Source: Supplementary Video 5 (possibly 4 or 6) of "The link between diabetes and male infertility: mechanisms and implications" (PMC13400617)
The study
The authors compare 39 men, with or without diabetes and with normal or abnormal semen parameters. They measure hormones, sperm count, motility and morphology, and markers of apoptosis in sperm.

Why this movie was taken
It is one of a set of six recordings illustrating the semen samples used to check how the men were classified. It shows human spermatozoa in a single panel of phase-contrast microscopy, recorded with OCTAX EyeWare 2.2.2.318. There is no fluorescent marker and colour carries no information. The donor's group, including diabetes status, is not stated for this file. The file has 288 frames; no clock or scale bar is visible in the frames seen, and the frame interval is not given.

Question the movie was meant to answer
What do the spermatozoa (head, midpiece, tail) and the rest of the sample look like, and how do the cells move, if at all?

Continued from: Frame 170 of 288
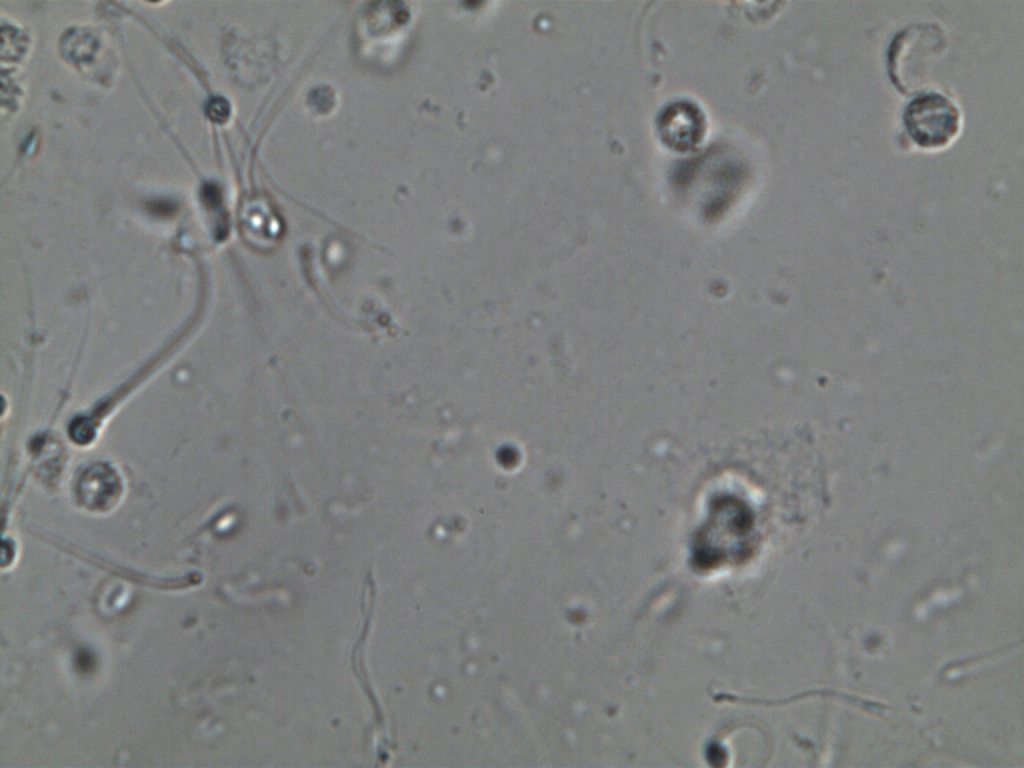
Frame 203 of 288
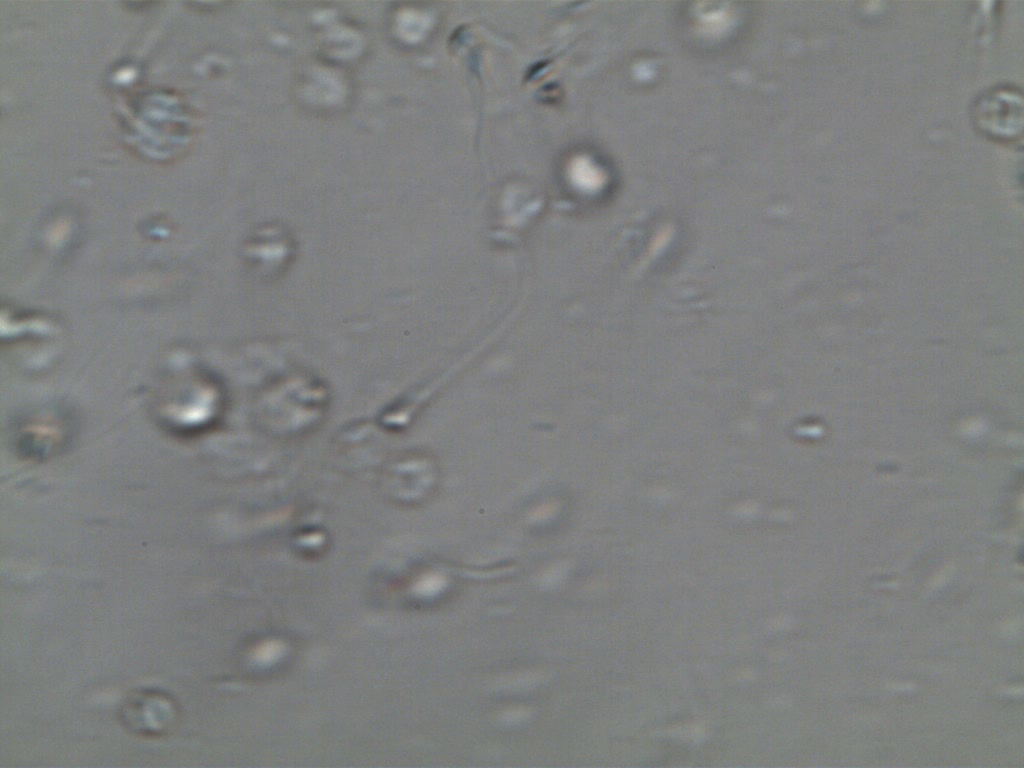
The wandering sperm crosses the convergence of tails without being captured, so its axonemes keep producing slow thrust. It gains about five head lengths on the refractile cell along a zigzag path, its head still alternating between broad and narrow. When focus allows, two tails part behind it, one toward the refractile cell and one curving the other way, and the swelling at its neck widens and narrows as they move. Paired midpieces explain this better than retained cytoplasm alone. The thick-tailed sperm left behind keeps its curve, which argues that it does not beat.

Stronger swimmers show how much thrust a regular waveform gives. One, edge-on for much of its path, climbs nearly straight past the granular debris for more than fifteen head lengths. Another, apparently the blurred head once beside the wanderer, crosses to the debris and passes it. The small-headed sperm keeps swimming away from the convergence, at least four more head lengths. The hooked sperm probably gains seven to eight head lengths past a stationary neighbour, its tail still looped.

Refocusing shows that the smear beside a round cell is a coarse granular body, perhaps a degenerating cell or aggregate. The large round body's curved process holds its shape. Stage movement then brings in more round cells.

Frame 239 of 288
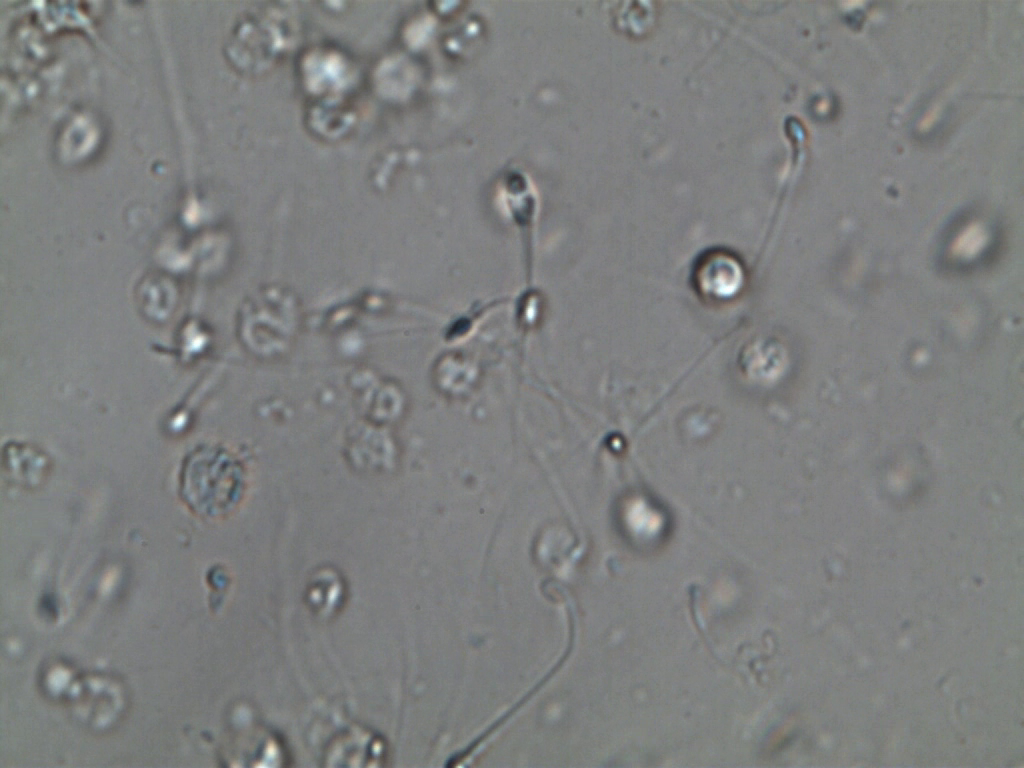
Dynein-driven beating still yields very different thrust. One sperm leaves the converging tails, swims past the granular round cell and along the curved, thick-tailed sperm, gaining roughly nine head lengths at an even pace before it becomes hard to follow near the granular cells.

A slower one, probably the wandering sperm given its pace, its V-shaped neck and a second tail line behind it, draws about three head lengths away from a stationary bright-headed neighbour. One tail trails straight back across that head without holding the sperm, so contact there, if any, is not firm adhesion. It swims onto a pale, out-of-focus globule that had lain ahead of it, which makes its neck look more swollen than it is.

A dark-headed sperm beside them changes its tail from a wide arch to a shallower bend yet shifts only about one head length. Its axoneme is probably active, with an ineffective beat or drag from neighbouring tails.

The thick tail keeps its curve, and sharper focus reveals a coiled tip, suggesting a fixed structural or osmotic defect. Other sperm at the convergence keep their arrangement; agglutination and chance overlap remain unresolved.

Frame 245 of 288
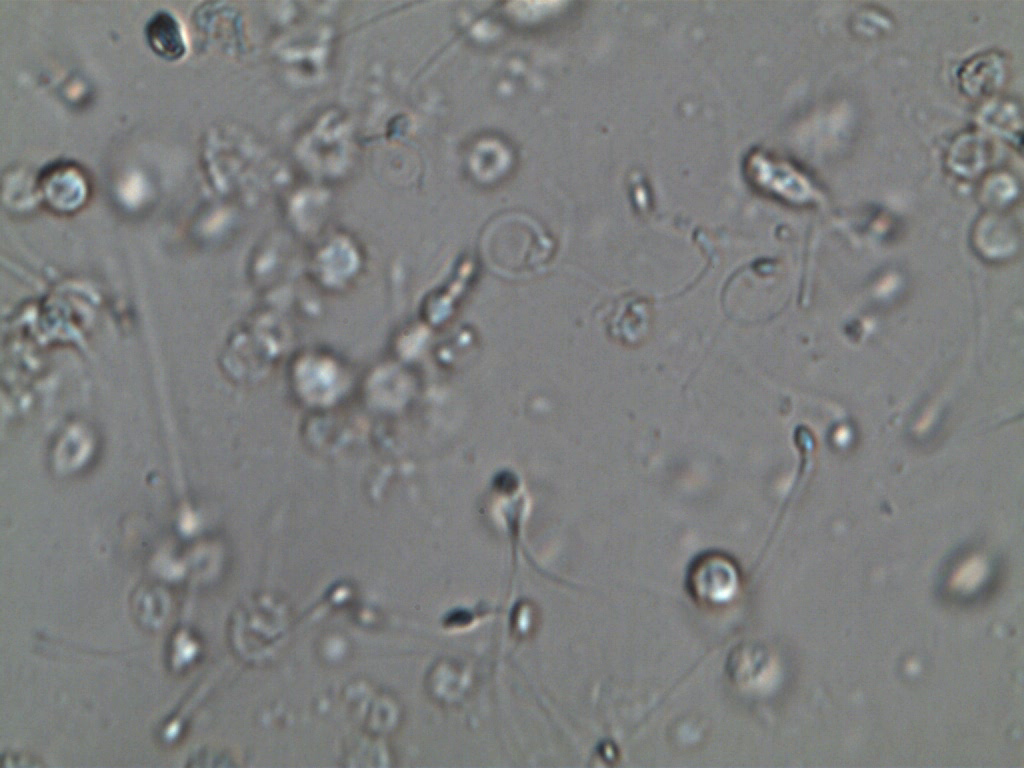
Dynein-driven bending continues in cells that gain little ground here, so active axonemes again fail to guarantee progress. The wandering sperm pulls only about half a head length further from its bright-headed neighbour. Its neck opens into a sharp fork: one tail runs straight back while a second curves aside. Together with its two-tailed look earlier, this makes its identity more secure and an exposure artefact or retained cytoplasm a poor explanation; duplicated flagella, or two joined sperm, fit better. Two tails bent in different directions would waste much of their thrust.

The dark-headed sperm beside it turns its head and flattens its tail arch almost in place. At left, a tail shifts beside a bright head that stays put, probably its own; tethering or a weak beat could hold that cell. In the nearby pair, one sperm pivots its head by about one head length.

Stage movement reveals several sperm with looped or coiled tails. Coiling can reflect axonemal defects, epididymal problems or osmotic stress, which one sharp view cannot separate. A large, tapered granular cell nearby remains unresolved.

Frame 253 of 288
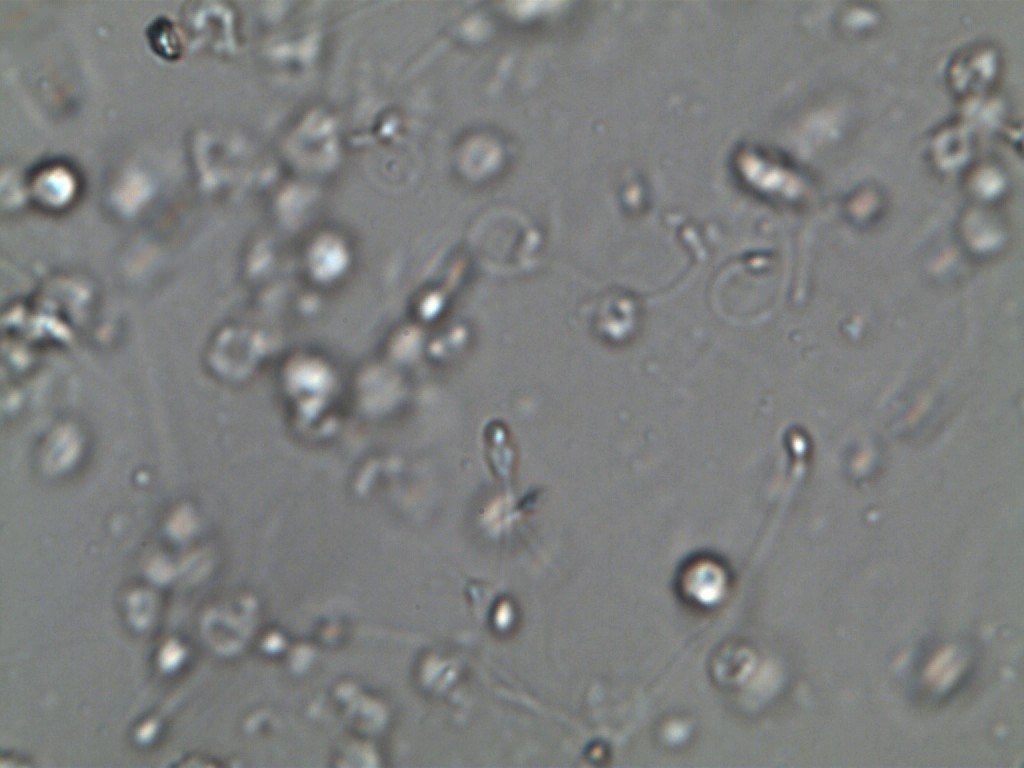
A sperm that had been reorienting almost in place now turns its beat into forward thrust. The dark-headed cell first swings its head from pointing sideways to pointing along the wanderer's path, then covers about four head lengths relative to the stationary bright-headed neighbour and reaches the wanderer's rear. Its axoneme is therefore competent; drag from nearby tails or unfavourable orientation probably held it back.

The wanderer gains only about one head length. The pale patch at its neck lags behind as it advances, so that patch is a separate out-of-focus globule; the thickening that stays with the head is probably its paired midpieces.

Another sperm swims from beside the round-cell cluster toward the bright-headed cell, tail trailing, gaining at least three head lengths before it becomes hard to follow.

The looped-tail sperm keep their loops, which could mean fixed coiling or a held bend. Refocusing explains the round cells' changed texture.

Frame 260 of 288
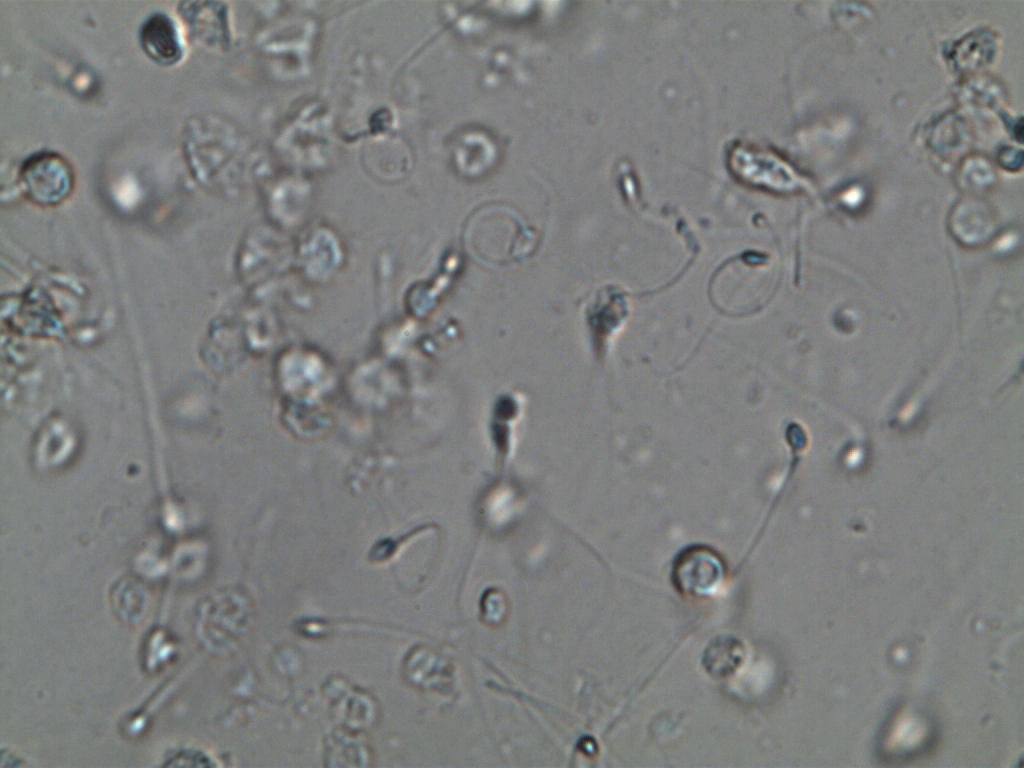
The dark-headed sperm converts its beat into sustained progressive swimming. It draws alongside the wanderer, pulls ahead and gains six to seven head lengths on the stationary oval neighbour, with its head narrowing and broadening on the way. It ends overlapping a round granular cell; whether they touch is unclear. This strengthens the case that its axoneme was competent all along and that its setting or orientation held it back.

The wanderer gains only about one head length. The globule behind it stays with the field. A dark thickening remains just behind the head, and two tails spread from it to either side of the globule, so paired midpieces remain the best reading, with a joined second sperm still possible. With one tail, the dark-headed sperm covers several times the wanderer's distance over the same frames.

A third sperm darts about three head lengths away from the oval neighbour, then pivots while its hooked tail changes curvature: an active but probably asymmetric beat.

Sharper focus shows no clear tail on that neighbour, so calling it a sperm is uncertain. Looped tails keep their loops.

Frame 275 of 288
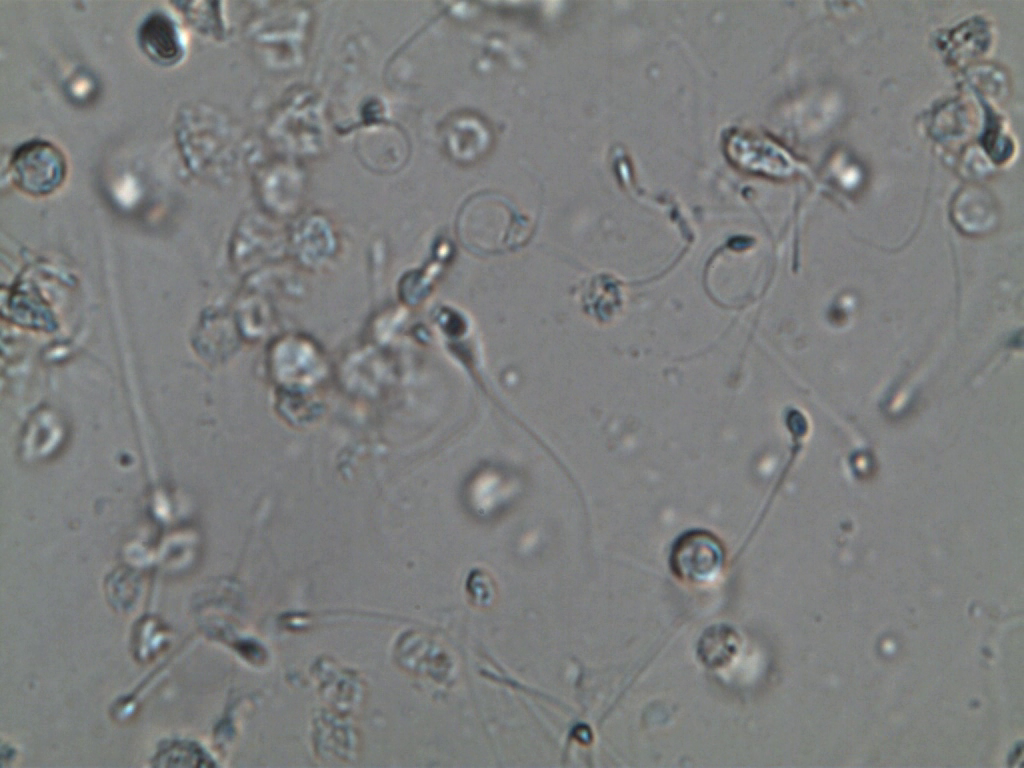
The dark-headed sperm keeps producing strong, regular thrust: it leaves the round granular cell almost at once, so any contact there was not firm adhesion. It gains about seven head lengths, passes the bright head of a sperm with a kinked tail, then swims out of view while the granular cell stays behind.

The hooked sperm first pivots with little gain, then runs about nine head lengths across another granular cell with its tail straighter. Its beat therefore alternates turns and runs, probably as beat symmetry changes. A head pointing back the other way at the end is probably this cell after another turn, but overlap leaves its identity uncertain.

The wanderer gains only two to three head lengths, slowing beside small bodies next to the round-cell chain. One head is visible with a tapered thickening behind it; from this leave a long, curved tail and a fainter second one to the other side. Both were plain a few frames earlier, so the flagella stay duplicated and the thickening probably holds both midpieces. The loops near the round cells hold. The loop below the tapered granular cell also persists, but its free end shifts, so it need not be fixed.

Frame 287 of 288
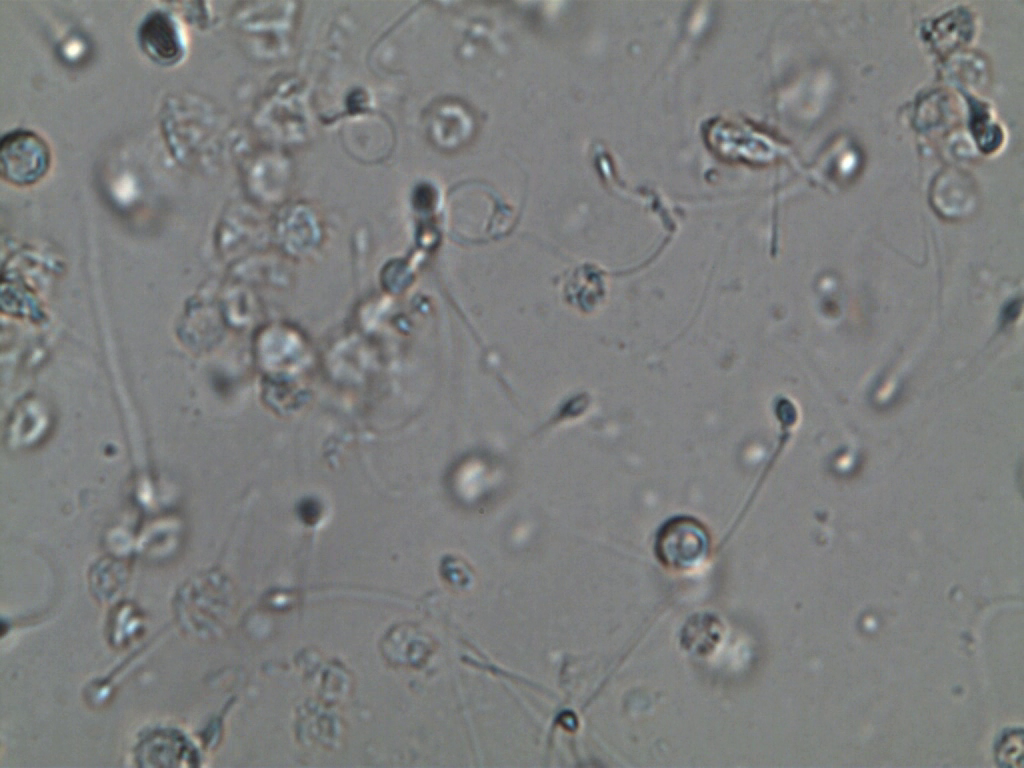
Motile sperm keep generating thrust to the end of the recording. The wanderer pushes past the small bodies that end the round-cell chain, gaining three to four head lengths at an uneven pace, its tails spread behind it on separate curves. It overlaps those bodies briefly but is not caught, so its slowdown there was temporary. A faster sperm leaves the lower cells and swims past an out-of-focus globule for more than ten head lengths; it is probably the hooked sperm after its turn, now swimming nearly straight. A defocused one crosses the round-cell cluster about as fast, probably at another depth.

The loop below the tapered granular cell proves to be an active bend: the head moves off along its arc, the loop opens within a few frames and the sperm leaves. A held bend can thus imitate a coiled-tail defect. The two loops nearer the round cells persist, consistent with fixed coiling.

This mixed sample shows motile and immotile sperm, abnormal tails, a probable two-tailed sperm and many round cells, but cannot link them to diabetes.

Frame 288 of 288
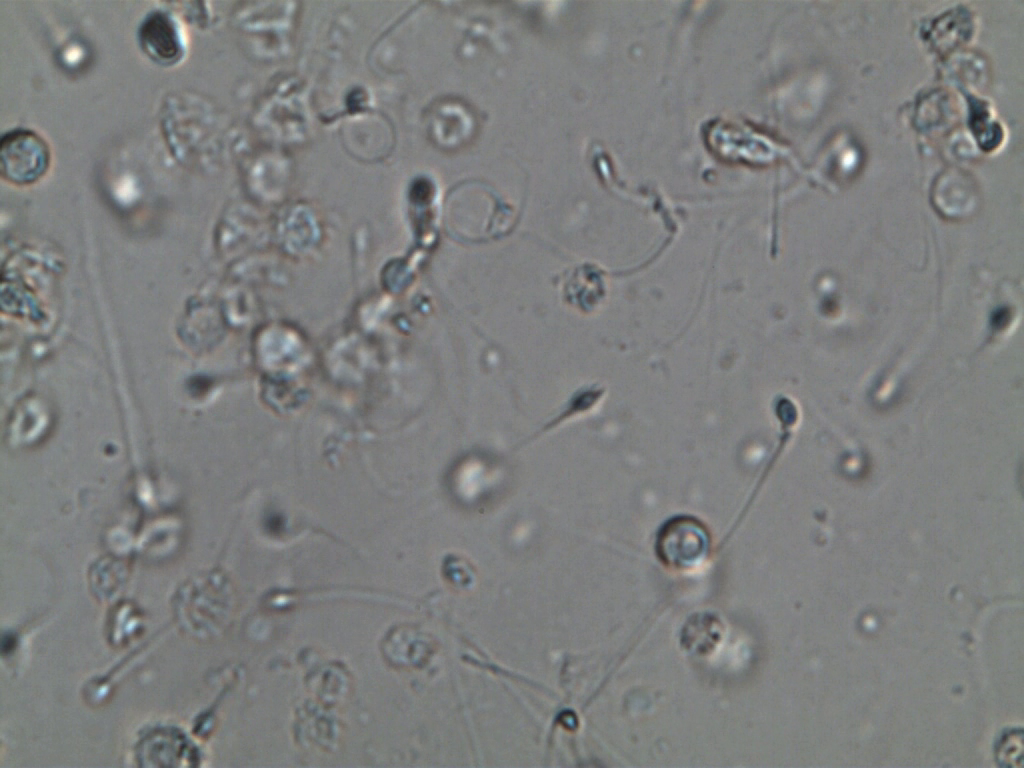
Between two consecutive frames, axonemal bending shifts several sperm while stationary neighbours hold position, so these are the cells' own movements. Below the round-cell cluster, a defocused sperm moves sideways by about one head length as its tail swings from trailing downward to pointing aside, opposite the shift. That is probably a turn, or the side-to-side head swing of a beating sperm; one interval cannot separate them. The swimmer leaving the out-of-focus globule gains about half a head length, its head darker and narrower, which fits rolling or tilt. A sperm at the left edge shifts its head slightly while its curved tail straightens.

The wanderer barely advances, although its neck region looks longer and its faint tail lines change position, so at least one of its flagella still beats. Near the upper-right granular cells, a thin tail's hooked tip straightens without an obvious head advance, suggesting an active but held cell, though its owner is unclear. The two loops nearer the round cells persist, still consistent with fixed coiling.

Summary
A human sperm advances when axonemal dyneins, using ATP, bend its tail with enough regularity to give net thrust. Because the frame interval is unknown, times here are frame numbers. By frame 41 the sample had separated into progressive swimmers, active cells gaining little ground, and cells that kept their posture. One swimmer covered about ten head lengths during frames 41–55, and another over twenty during 104–140, at about one per frame. One slow sperm can be followed from frame 1, with its identity slightly uncertain near 55 and only probable around 210–220. It moved unevenly, slowed beside a stationary tail by 104, and crossed the converging tails by 203. It shows two tails, sometimes more lines, leaving a forked neck (frames 25–36, 83–115, 245–247, 266–275). A hooked sperm travelled about ten head lengths during 140–170. A dark-headed sperm reoriented almost in place, then swam progressively from about 248 to 269. Several apparently immotile sperm shared this fluid, so the medium alone is unlikely to explain their stillness. Stage movement and refocusing changed which cells could be judged.

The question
The movie answers the question partly. Motility is clear: progressive swimming (frames 1–55, 111–133, 176–198, 248–288), weak or turning movement (26–41, 222–245) and no visible beat all occur. Shape is answered for cells in focus: oval heads, small heads (140–186), a thick neck (1, 73), a probable two-tailed sperm, two heads moving as one (78–94), and bent or coiled tails (1, 239, 288). The rest of the sample contains many round granular cells, refractile globules and debris (1, 253, 288). Percentages, velocities, acrosomes and viability cannot be read, since the fields are unsystematic, unscaled and untimed. The donor's group is unstated, so nothing here bears on diabetes.

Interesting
1. One sperm probably swims with two or more flagella, at a quarter to a fifth of the fastest cell's pace (frames 104–140), and another unit carries two heads. Failed separation of germ cells could make such forms: multi-headed and multi-flagellated sperm are reported in a man with an AURKC mutation [PMC10494959], but one or two cells cannot suggest that diagnosis. Attached pairs are the alternative; in mice, sperm can swim tethered in duos or trios [PMC4354980]. I am confident of the doubled tails, unsure whether one cell or two makes them. Stained morphology, DNA content and electron microscopy would tell.

2. Individual sperm changed their propulsion. The dark-headed cell went from reorienting to swimming, the hooked cell alternated pivots and runs, and a looped sperm uncoiled and left (frames 245–288). In mouse sperm, occasional rolling and brief attachments abruptly redirect swimming [PMC4354980]; calcium-regulated asymmetry or drag from neighbouring tails could also act here. The switches are certain, their cause is not. High-speed flagellar tracking with calcium imaging, in crowded and diluted samples, would test it. The uncoiling also warns against scoring a tail as coiled from one frame; two other loops stayed closed to frame 288.

3. Round cells are abundant. Leukocytes would suggest inflammation and a source of oxidants; immature germ cells would suggest disturbed spermatogenesis. Their presence is certain, their identity is not. Peroxidase staining marks granulocytes [PMC8915675]; CD45 and germ-cell markers would separate the rest.

